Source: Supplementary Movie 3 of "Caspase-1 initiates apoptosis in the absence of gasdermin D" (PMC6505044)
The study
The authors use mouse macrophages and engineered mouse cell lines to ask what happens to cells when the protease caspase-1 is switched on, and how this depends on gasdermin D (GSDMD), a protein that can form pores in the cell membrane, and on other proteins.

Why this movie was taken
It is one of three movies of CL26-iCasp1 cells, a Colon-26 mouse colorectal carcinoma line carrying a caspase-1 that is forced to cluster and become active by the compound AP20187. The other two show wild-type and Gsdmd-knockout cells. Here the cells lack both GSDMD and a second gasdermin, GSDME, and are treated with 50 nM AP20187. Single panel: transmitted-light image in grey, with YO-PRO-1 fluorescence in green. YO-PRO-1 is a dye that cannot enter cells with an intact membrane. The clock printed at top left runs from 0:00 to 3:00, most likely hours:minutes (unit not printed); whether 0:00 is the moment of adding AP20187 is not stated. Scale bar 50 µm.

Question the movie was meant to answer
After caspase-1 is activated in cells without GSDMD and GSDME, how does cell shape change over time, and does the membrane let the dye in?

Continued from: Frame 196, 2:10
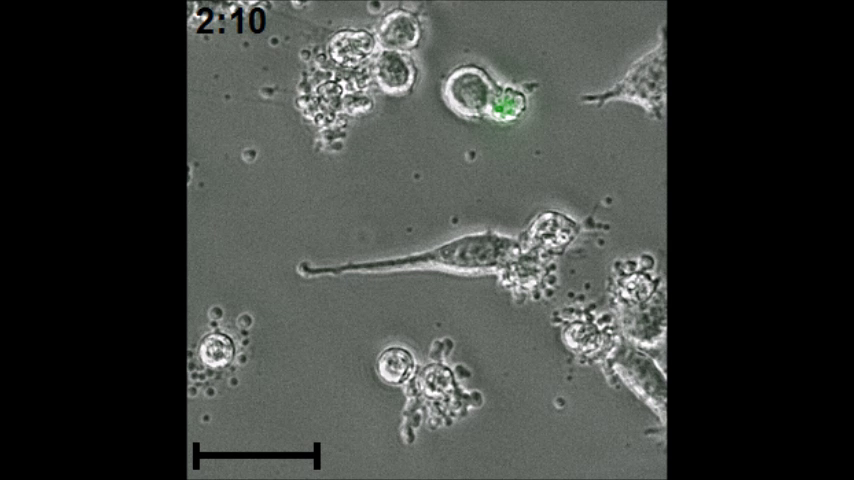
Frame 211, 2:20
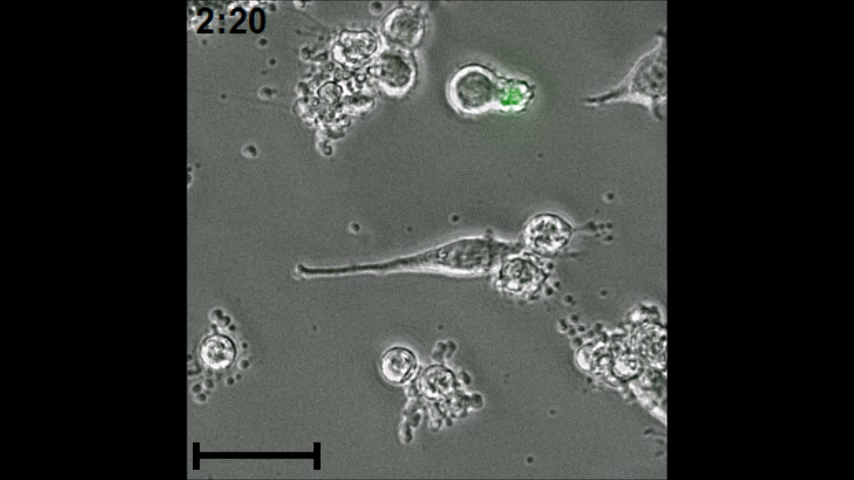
Another cell has probably gone through contractile collapse, this time in the crowd at the right edge. Beneath the right-edge bleb cluster, a granular cell still had a smooth, broad margin at 2:10; by 2:15 blebs covered its place, and by 2:20 a tight mass of spheres and beads lay there. The older cluster shifted downward in the same step, perhaps because the collapsing cell pulled in what was attached to it. Overlap means that some of these blebs could instead be older material rolling over the cell.

The cell beneath the long spindle cell has gathered itself into a compact, ruffled body with a few outlying beads, supporting death over mitosis. The upper right-hand cell continues to consolidate, its broad oval becoming a sphere while a beaded strand stays behind.

YO-PRO-1 enters neither the new mass nor these bodies, so membranes still hold more than two hours in. The presumed daughters stay unblebbed and the long spindle cell spread.

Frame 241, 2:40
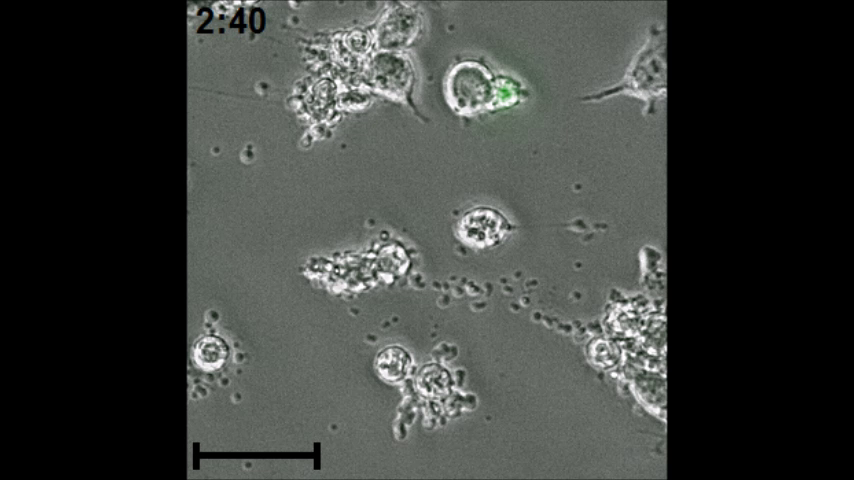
The spindle-shaped holdout has finally collapsed, showing that a late response can be as abrupt as an early one. Still stretched along its long process at 2:35, it is by 2:40 a knobbly mass drawn toward that process's far tip, its last strong anchor. Sudden contractility probably tore free its opposite end. The recoil apparently moved its partners: the smooth sphere shifted the same way and is now lemon-shaped on a thin tether, while the blebbing neighbour left its place, probably dragged into the mass, with a trail of beads behind. Its breakup remains possible. None of this violent pulling admits detectable YO-PRO-1.

By contrast, the presumed daughters are spreading. Both lose their bright rims and look flatter, and the lower one extends a process that lengthens steadily from 2:25. This revives the re-spreading I dismissed at 2:10 and strengthens the case for division, so these cells still have working adhesions and cytoskeleton. The upper right-edge cell also stays spread.

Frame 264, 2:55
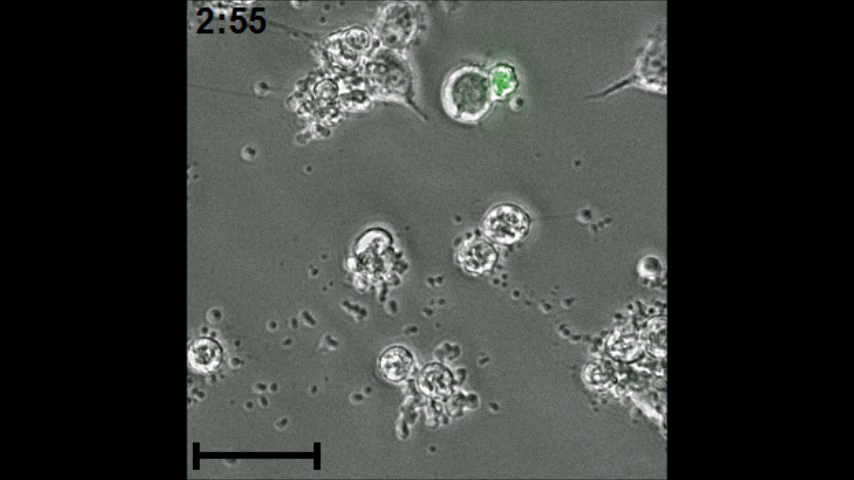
The newly collapsed spindle cell goes through the early cells' sequence: by 2:45 its stretched mass has gathered into a ball of blebs, and by 2:50 it carries one large smooth bleb. That bleb, with a pale crescent inside, is probably membrane lifted from the cortex and partly filled by cytoplasm, so a late death seems to use the same machinery as an early one.

The blebbing neighbour reappears at 2:45 as a separate beaded ball beside the smooth sphere and stays against it, so it was probably pulled along and released, not broken up as I allowed at 2:40. The sphere rounds up as tension on it eases. Small beads from the trail scatter across the field, probably shed apoptotic bodies now floating free.

The presumed daughters remain flattened, one still holding its process. The old corpse becomes rounder, with more even YO-PRO-1 signal; no other cell or fragment admits detectable dye, nearly three hours in.

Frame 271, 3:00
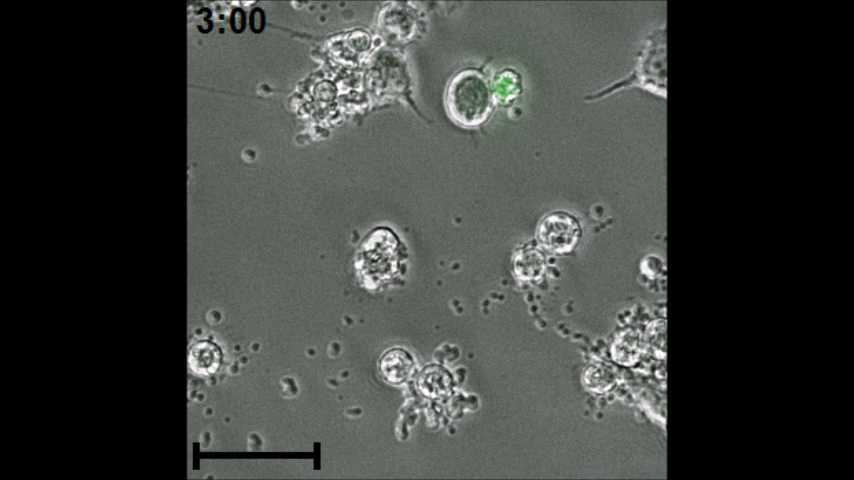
The spindle cell is consolidating: its large bleb and the blebs around it have merged into one compact, rough oval within five minutes, so its cortex is probably still contracting around a sealed membrane. The smooth sphere and its beaded companion have moved together toward the far end of the sphere's thin tether, while the nearby dying pair stayed put. Stored tension probably reeled them in, so I was too quick to say that the tension had eased, though drift is possible.

The lower presumed daughter now stretches its lower edge between two corners, so its adhesions are still working and spreading continues. The smooth cell beside the corpse becomes oval, with fine fibres still extending from it and no blebs.

After three hours, most cells have collapsed, yet YO-PRO-1 marks only the old corpse. Without GSDMD and GSDME, the response here looks like asynchronous apoptosis with a membrane that holds; later lysis remains possible, and caspase-3 is inferred.

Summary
AP20187 clusters caspase-1 so that its copies activate one another. Without GSDMD or GSDME, these cells lack the two expected gasdermin routes to lysis, and most (about eleven of some fifteen) instead collapse in a way that looks like apoptosis. At 0:00 nearly all are spread. The first contract and bleb by 0:10–0:15, including cells at the field's margins, others follow by 0:25 and 0:45, and the long spindle cell goes between 2:35 and 2:40. Most collapses take about five to fifteen minutes, whereas the wait before them varies by more than two hours, suggesting a switch thrown separately in each cell. Blebs then merge, retract and regroup, often leaving a smooth sphere, about 15 µm across in two cells at 1:15, with small beads. Some beads are shed as probable apoptotic bodies, the first clear case by 0:40. This probably reflects actomyosin contraction under a sealed membrane, driven by caspase-3 through Bid and mitochondria, as shown in GSDMD-deficient macrophages (PMC7190276); none of these steps is measured here. One cell probably divided instead, and a few never blebbed. YO-PRO-1 marked only a body already positive at 0:00.

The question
Cells retract, round up, bleb and partly fragment, without the ballooning and dye uptake typical of pyroptosis, and their membranes exclude YO-PRO-1 throughout. Away from the old positive body, no signal exceeded about a tenth of its peak. The first blebbing cells, rearranged at 0:35 and sphere-bearing at 1:15, are still unlabelled at 3:00, more than two and a half hours after collapse. The two sister movies supply the comparison: many wild-type cells swell and take up dye by 0:05–0:15, whereas Gsdmd-knockout cells first bleb unlabelled, then several balloon and take up dye about 25–55 minutes after blebbing. So loss of GSDMD changes how death begins, and additional loss of GSDME appears to remove the leak that follows, judging from one field each. The movie answers clearly for shape and dye entry over three hours. It does not measure caspase-3, has no untreated cells, and cannot exclude later lysis. Frames 0:00, 0:35, 1:15, 1:55 and 3:00 show the course.

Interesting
First, the apoptotic-looking cells exclude YO-PRO-1, although caspase-activated pannexin-1 admits a similar dye, TO-PRO-3, into apoptotic Jurkat cells (PMC10858176). Blebbing Gsdmd-knockout cells in the sister movie also look unlabelled until they swell, so this early exclusion does not depend on losing GSDME. The line may have little pannexin-1, or uptake may fall below the display threshold. Pannexin-1 blots and quantitative imaging would test this. The strong apparent effect of GSDME also differs from mouse macrophages, where losing it gave Gsdmd-deficient cells no added protection from lysis (PMC7190276); cell type may decide.

Second, one upper cell probably divided at about 1:25–1:40, and a daughter spread by 3:00 while neighbours had collapsed. Caspase-1 level or activation may vary between cells. I am fairly confident of the division, but not of the cause. A chromatin marker with tagged caspase-1 and a caspase-3 reporter would relate dose to fate.

Third, the cell beside the corpse stayed rounded and unblebbed from about 0:20 to 3:00. It could be arrested in mitosis, or be poorly attached with its death program stalled. The persistence is clear; either explanation is a guess. Chromatin and caspase-3 reporters, followed by longer imaging, would separate them.

